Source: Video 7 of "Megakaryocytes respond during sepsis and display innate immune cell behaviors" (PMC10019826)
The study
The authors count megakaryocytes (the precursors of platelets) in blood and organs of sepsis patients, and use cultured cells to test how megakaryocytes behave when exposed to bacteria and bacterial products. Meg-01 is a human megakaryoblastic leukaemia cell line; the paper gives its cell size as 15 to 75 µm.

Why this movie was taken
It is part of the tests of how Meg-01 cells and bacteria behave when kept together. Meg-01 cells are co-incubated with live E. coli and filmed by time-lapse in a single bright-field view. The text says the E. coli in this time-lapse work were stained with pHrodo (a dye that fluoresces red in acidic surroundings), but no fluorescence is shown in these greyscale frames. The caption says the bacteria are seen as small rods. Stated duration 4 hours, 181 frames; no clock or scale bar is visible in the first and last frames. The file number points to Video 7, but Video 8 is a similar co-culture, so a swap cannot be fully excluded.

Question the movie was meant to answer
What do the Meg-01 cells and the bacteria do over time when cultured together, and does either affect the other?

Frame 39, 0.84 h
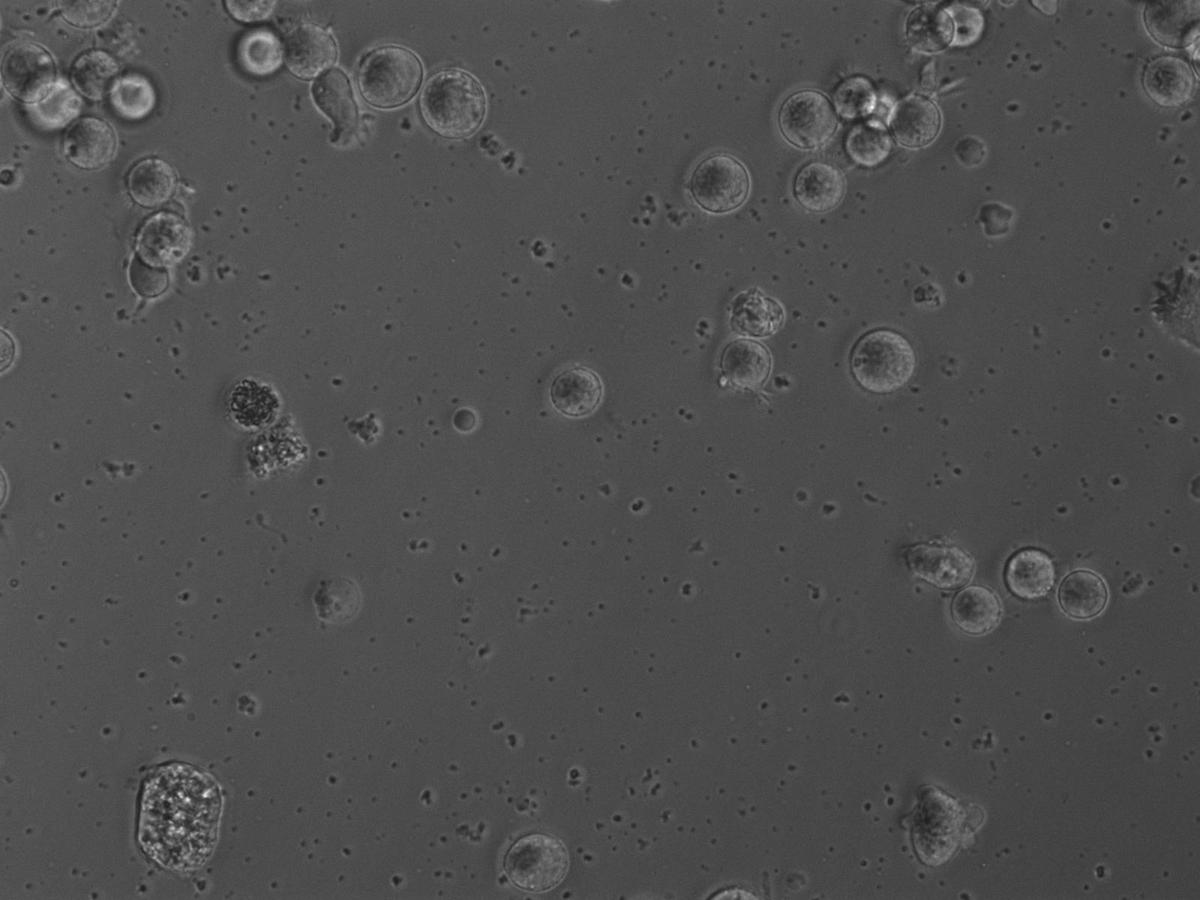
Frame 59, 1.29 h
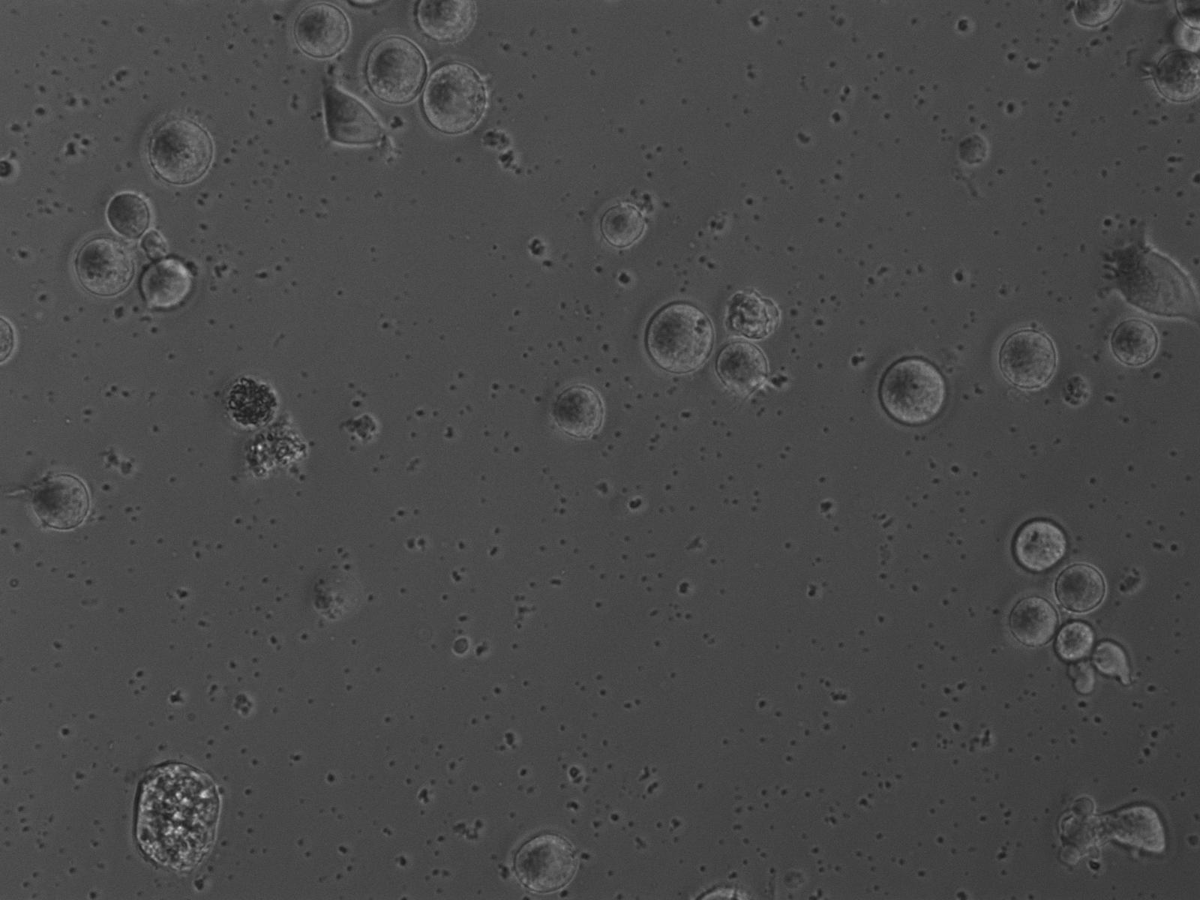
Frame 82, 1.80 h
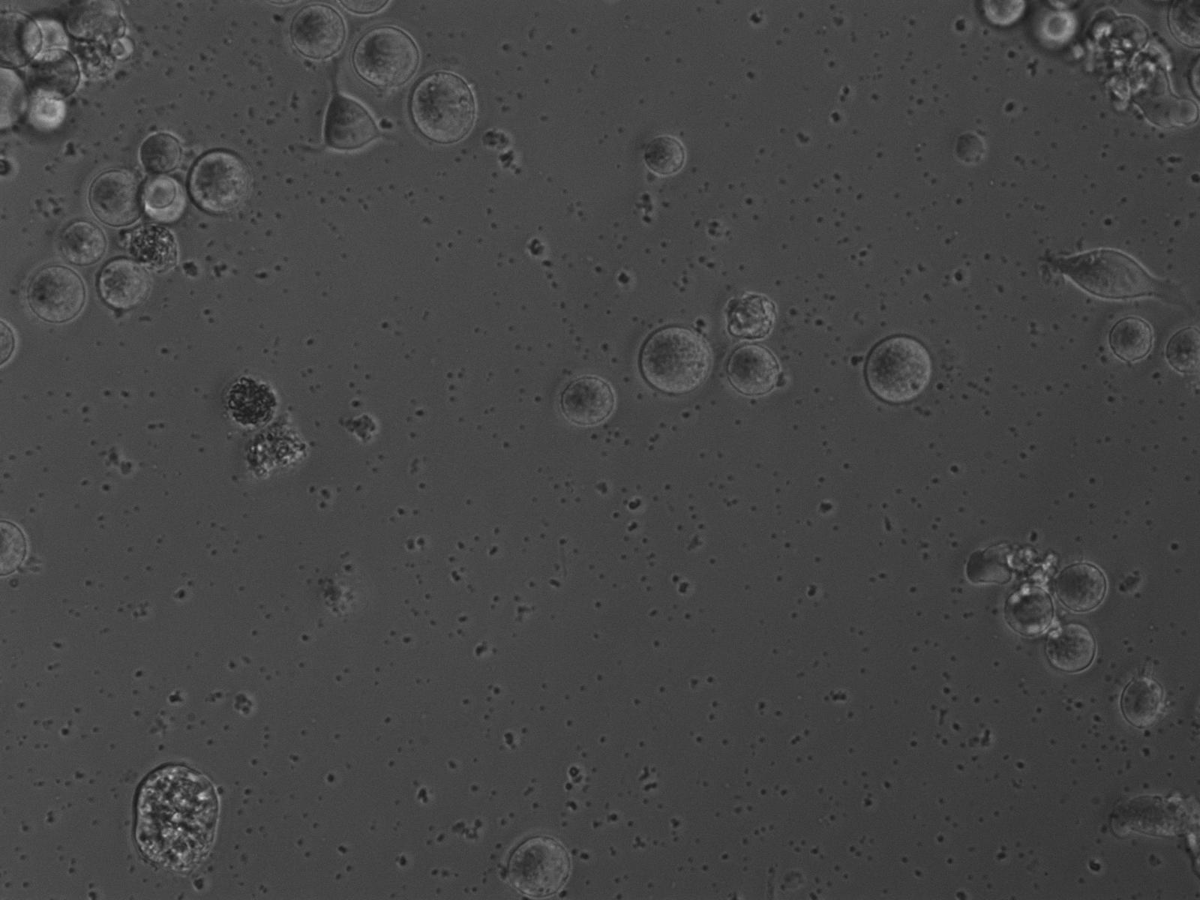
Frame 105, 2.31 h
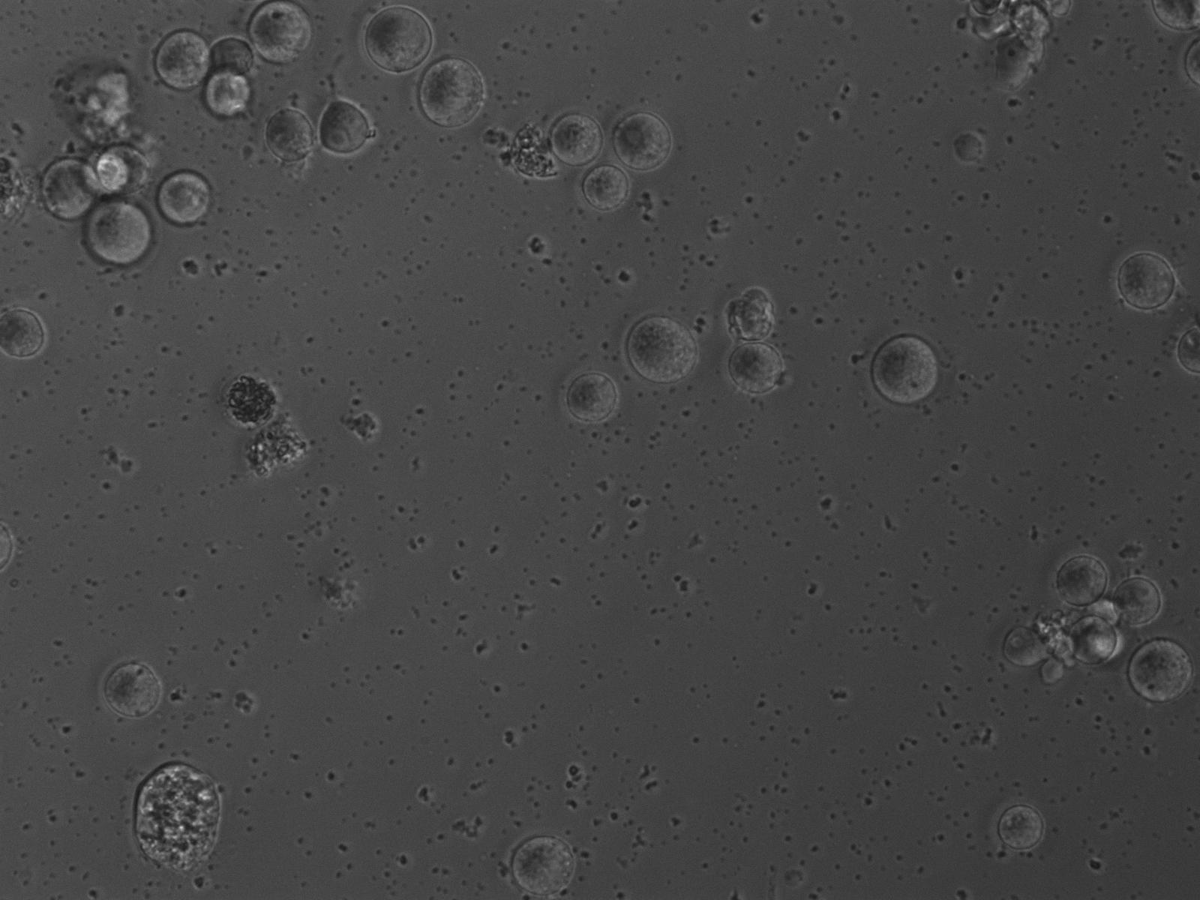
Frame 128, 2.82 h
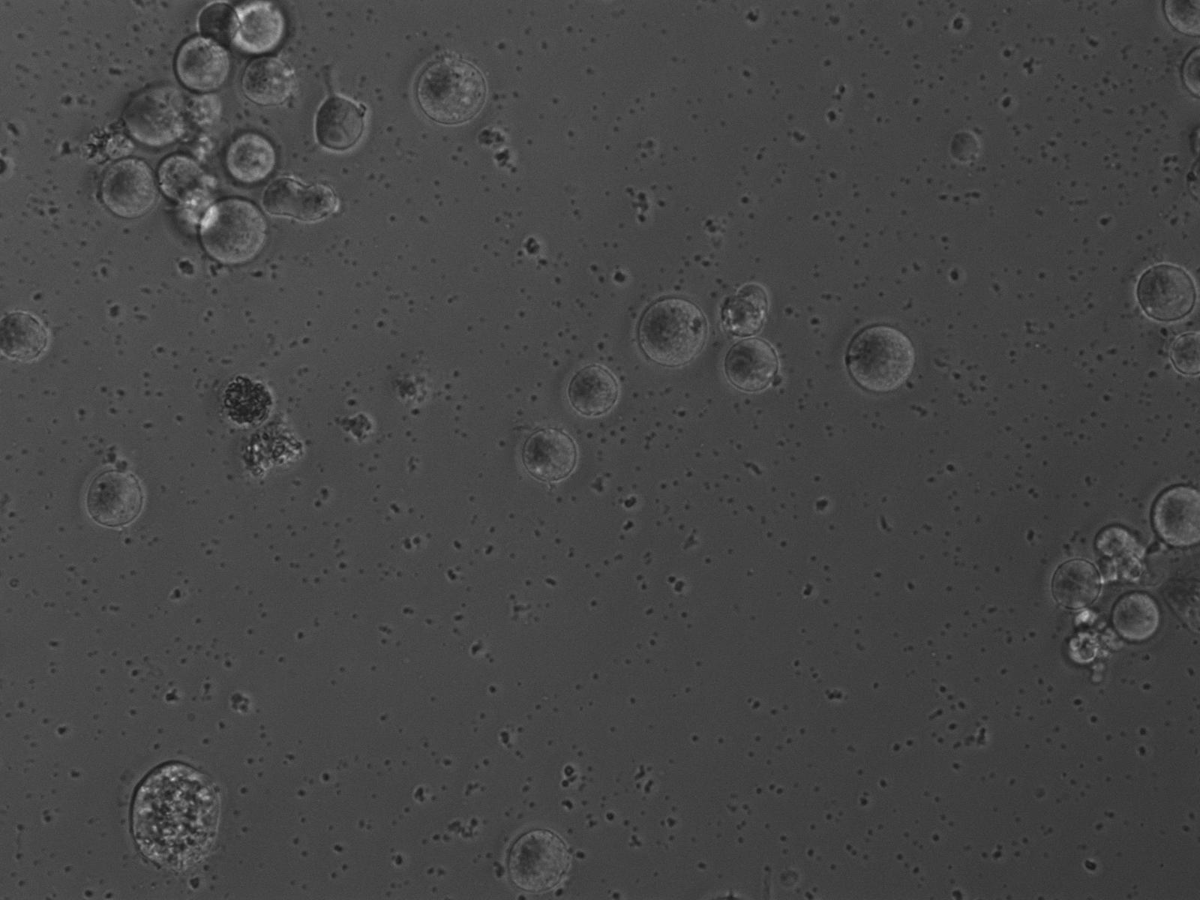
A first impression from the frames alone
Presumed bacteria stay in place for hours without forming colonies. Seen: small specks, some short and rod-like, keep their pattern from about 1.3 h to the end. Existing clumps look much the same, and newcomers appear at scattered sites. Earlier counts rise and then level off. Established: E. coli in rich warm medium should double several times in this period. Inference: the settled population is arrested, sheds its daughters, or is largely not live bacteria. Dye labelling, antibiotic in the medium or a Meg-01 product could arrest it. This sits awkwardly with the authors' description of multiplication and clusters, so it bears directly on the movie's question.

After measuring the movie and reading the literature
"Rapidly multiplying" bacteria settle but rarely grow
In a film captioned as showing rapidly multiplying bacteria among human megakaryoblast cells, 199 of 209 isolated stuck specks that could be followed for 2.6 hours stayed below 1.5 times their starting size; why they did not grow, and whether all are bacteria, is untested.

The cause cannot be tested with this material: there is no bacteria-alone film, viability stain or label channel, and the fluid above the floor is unseen. What can be tested is whether specks on the floor grow, as the caption says they do.

They become abundant from about 0.6 h. Their number rises steeply, bends over, peaks near 2.5 h and drifts down. Steady multiplication should steepen such a curve; settling from a finite suspension should flatten it. The first reader's 'pattern is kept' is only partly right: about 38% of the specks at 1.3 h are found in place 80 s later, and about the same share at 4 h. The stuck class is stable, with 91% of 216 members still present near 4 h, and it roughly doubles through new arrivals while the mobile class falls by about a third from its peak.

Of 209 isolated stuck specks re-found after 2.6 h, 199 stayed at or below 1.5 times their area, with a median of 1.02. One daughter pasted beside a real speck gives 2.0, so a retained division would show. The result holds at three thresholds and for later starting frames; the earliest start gives a small rise, 7.5% over 3 h. Of the ten exceptions, five gain a second body abruptly, as in capture, though division is not excluded in each; five are confounded by passing cells, neighbours or late arrival. New stuck specks are about as frequent beside old ones as beside random points. Retained division is thus rare among the stuck specks counted. The claim does not extend to the mobile majority, which cannot be followed singly.

Video 8, the other co-culture, differs. There 17 of 19 re-found clusters grew more than 1.5-fold between frames 25 and 64, some touching Meg-01 cells. It is an imperfect control: its clusters nearly stall at frames 25-46, early growth includes aggregation, and its label and clock are unclear. That stall keeps shed daughters alive as a rival.

The text says the time-lapse used pHrodo-labelled bacteria; Methods describe staining at pH 9, PBS storage at 4 C and an uncounted dose. Dye, storage, lag, a cool stage or antibiotic could each explain the lack of growth, and some specks may be debris. Dye damage is unproven: SYTO 9 blocks growth of attached E. coli, but CFSE left three species viable. A Meg-01 antibacterial product is conceivable from platelet work but has no positive evidence here.

The value is corrective: the caption's 'rapidly-multiplying' is not supported by the stuck specks in this file. An unstained bacteria-alone film with plate counts would settle the cause.

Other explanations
1. Specks largely debris, dead bacteria or platelet-like particles (about 13%). For: many look round, no label visible. Against: mass arrival from about 0.6 h, some short rods. Not excluded.
2. Live bacteria dividing, daughters shed into suspension (about 7%). For: stuck objects need not gain mass; the fluid above is unseen; in Video 8 attached clusters also stall for a while as green background rises from 6 to 23. Against: the near-floor mobile count falls by about a third after its peak; stuck specks do not visibly elongate.
3. A Meg-01 product arrests growth (about 5%). For: platelets and their products slow some strains. Against: Video 8 clusters grow touching Meg-01 cells; same platelet study found growth promoted in seven of ten strains. Cannot be tested without bacteria alone.
4. Slow growth (about 5%). For: 7.5% median rise from frame 39, and a few two-body gains. Against: medians of 1.00 from later starts.
5. Focus, display or repeated-frame artefact (under 1%). Brightness falls early then steadies; no duplicates; result holds at three thresholds.

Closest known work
Nearest: PMC4243816 (opened): time-lapse of surface-adhering E. coli; SYTO 9 completely blocked replication while GFP-expressing cells grew. Same: attached bacteria that do not grow in time-lapse, possibly through a dye. Differs: different dye class, with controls. What is left as new is only the measurement that this file does not show the captioned multiplication.
PMC1533832 (opened): CFSE labelling did not affect viability, a counter-example to dye toxicity.
PMC9313237 (opened): platelets lowered growth of three E. coli strains and raised that of seven. Differs: platelets, bulk growth.
PMC3213094 (opened): platelets and beta-defensin 1 slow S. aureus in clusters; megakaryocytes carry the mRNA. Differs: cell and species.
PMC12653910 (opened by keyword): review of megakaryocytes in bacterial infection; no Meg-01 bacteriostasis in the passages read.
PMC9374440 (abstract only): CXCR4-high megakaryocytes in host defence.

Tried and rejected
A first speck detector masked specks with bright halos and took in noise; discarded. In the second, bright-peak controls outnumbered dark ones at low thresholds, so 0.05 and 0.08 were used. At 0.05 false detections remain (bright control 919 against 1,196 dark at frame 105, partly halos); 0.08 (210 against 1,037) shows the same pattern. Some 'growers' were merges with passing cells, and specks merging above 400 px were left out (0-4 per run). Video 8 frames 7-13 gave no usable growth control (5 re-found, 10 lost, median 1.02). Swimming and Brownian drift cannot be separated at 80 s. Video 8 frames 66-73 are a different display and were not used.

